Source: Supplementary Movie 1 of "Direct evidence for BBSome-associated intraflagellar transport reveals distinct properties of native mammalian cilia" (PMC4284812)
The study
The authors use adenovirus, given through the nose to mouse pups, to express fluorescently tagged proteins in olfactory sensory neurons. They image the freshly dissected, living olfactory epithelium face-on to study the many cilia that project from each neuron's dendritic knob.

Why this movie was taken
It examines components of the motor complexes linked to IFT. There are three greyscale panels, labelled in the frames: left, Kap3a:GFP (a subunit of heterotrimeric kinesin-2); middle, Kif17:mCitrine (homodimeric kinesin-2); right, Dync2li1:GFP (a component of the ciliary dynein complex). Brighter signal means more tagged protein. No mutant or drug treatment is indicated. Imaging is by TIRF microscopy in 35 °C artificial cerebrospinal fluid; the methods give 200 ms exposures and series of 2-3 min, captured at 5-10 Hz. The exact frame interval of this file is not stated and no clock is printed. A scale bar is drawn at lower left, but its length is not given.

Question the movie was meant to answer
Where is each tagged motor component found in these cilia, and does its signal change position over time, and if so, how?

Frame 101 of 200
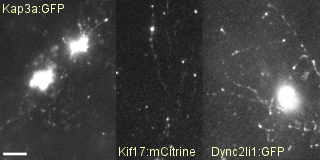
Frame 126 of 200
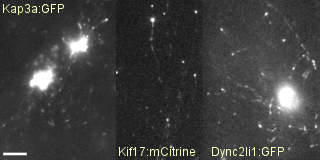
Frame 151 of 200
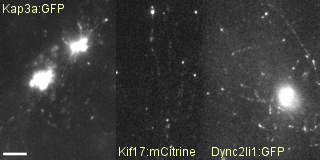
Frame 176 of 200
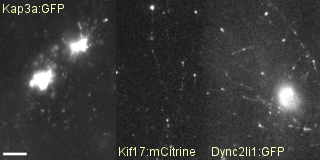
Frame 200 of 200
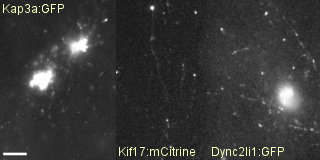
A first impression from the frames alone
A dynein-complex cluster halts mid-cilium where earlier clusters passed without stopping. Seen: a cluster moves steadily outward over frames 103-131, stops abruptly at about frame 137, condenses and stays within about one pixel until about frame 176, then fades. Over frames 18-40 an earlier cluster passed the same place smoothly and ran roughly 0.4 scale bar farther, and the shaft beyond was visible over frames 52-126. Little signal is seen beyond the site after the halt. Inference: the usable track may have shortened (loss or resorption of the thin distal segment), a local block may have formed, or the train may have converted there instead of at the tip. Lifting of the distal part out of the TIRF field, or the tip of an overlapping cilium, would look similar. Note 6 mentions the parking but not the apparent change of end point.

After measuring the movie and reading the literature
Halted dynein cluster may sit at neighbour's tip
One bright transport cluster really does stop partway along a smell-sensing cilium, but it ran slightly to the side of the clusters that passed, so it may simply have reached the tip of a shorter cilium lying alongside, or made one of the ordinary stalls that the authors already counted.

Olfactory neurons carry about thirteen cilia of very different lengths on one knob, so neighbours can lie side by side. That is the main issue here. The finding is one event in one cell.

What could not be shown comes first. No membrane label exists for this cell, so a tip cannot be seen. Two indirect tests of a hidden tip did not support it: retrograde trains are as frequent just beyond the site as just inside it (4 and 4), and spots spread sideways no more inside than beyond (0.22 and 0.20 px).

The halt is real. A bright cluster moves outward at 0.38 px/frame, stops at about frames 133-137 and stays within about 0.8 px until about frame 180 while dimming. No frames repeat and drift is corrected. Of three trains that came from upstream with a known outcome, two passed and this one stopped. The cluster said to have passed in frames 18-40 in fact emerges from a blob already parked at the same site.

The long cilium does not seem to have shortened. Beyond the site a spot moves outward over frames 133-145 and one moves back over frames 145-200, above a control stretch. A short piece just past the site is dark. The absence of later crossings means little: one train arrives, at the end of the film, and merges with the parked spot. A few faint marks beyond the site are too weak to call.

My preferred reading, at about 58%, is a shorter cilium alongside. Nearer the knob two lines are resolved within one window. The halting train is at +0.75 px, passing train C and later train S2 at about -0.53 px, and passing train B between them at -0.06. The parked spot is 0.75 px to the side of where B and C passed. Separate cilia and a tip are inferred, and the lines merge between arc 24 and 36.

An ordinary stall is a strong rival at about 32%. The authors describe stalls and plot about 4.5 anterograde-to-stationary changes per 100 particles, for other tagged proteins. They also show this dynein subunit at tips. Dynein pauses are known in worm cilia and tip resting in algae.

Either reading is of a known kind. No clear repeat was found in three other movies, few paths of which could be read. A membrane marker, or a longer film showing whether trains on each line pass the site, would settle it.

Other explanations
(1) Ordinary stall on one cilium (about 32%). For: the paper counts about 4.5 anterograde-to-stationary and about 4.2 stationary-to-anterograde changes per 100 particles; A starting from the site fits a restart; no excess of retrograde trains or extra width at the site. Against: S's different lateral track, and the sideways parked position.
(2) Lifting of the distal part out of the TIRF field as cause (about 3%). For: arc 42-50 is dark after about frame 120 and C dims abruptly near 47 at frame 117. Against: arc 50-65 is visible; a train that lifts should fade, not stop sharp.
(3) Distal shortening or resorption (about 2%). Against: outward movement to arc 62 at frames 133-145, then return.
(4) New local block or conversion (about 4%). For: no clear later crossing. Against: one test only, censored; no clear retrograde train from the parked spot.
(5) Drift, splice or bleaching artefact (about 1%). Against: checks.

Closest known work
PMC4284812 (source, opened): nearest. Stalls, reversals and tip accumulation in the same cilia; differs only in that the stall count used IFT88 and Kif17. What is left as new is one Dync2li1 example, if it is a stall.
PMC5331336 (opened): single IFT-dynein molecules in C. elegans cilia pause (14% of anterograde tracks, average 0.71 s, longest 1 s) and reverse with no hotspot. Differs: organism, single molecules, much shorter pauses.
PMC5662288 (opened): Chlamydomonas trains move without significant pauses and reverse at the tip; dynein light intermediate chain rests at the tip about 1.8 s before returning. Same in tip dwelling of the same kind of subunit; differs in far shorter dwell (S dwells over 40 frames, exact time unknown).
PMC11770126 (abstract only): frequent train stoppages in Chlamydomonas without tubulin detyrosination; mutant precedent.

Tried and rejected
A single wide kymograph hides the strands. Strand-separated kymographs leak bright trains into the neighbouring strip, so the faint inner copy of S was not counted as a train. Automatic train counting inside and beyond the site gave 1 anterograde and 1 retrograde detection in the control stretch at the threshold used and missed some hand-followed trains, so it is weak evidence either way. Lateral spread inside versus beyond did not support a second strand at arc 24-36. Whether S2 crosses could not be decided. No speeds in micrometres per second are given because scale and frame interval are not stated.

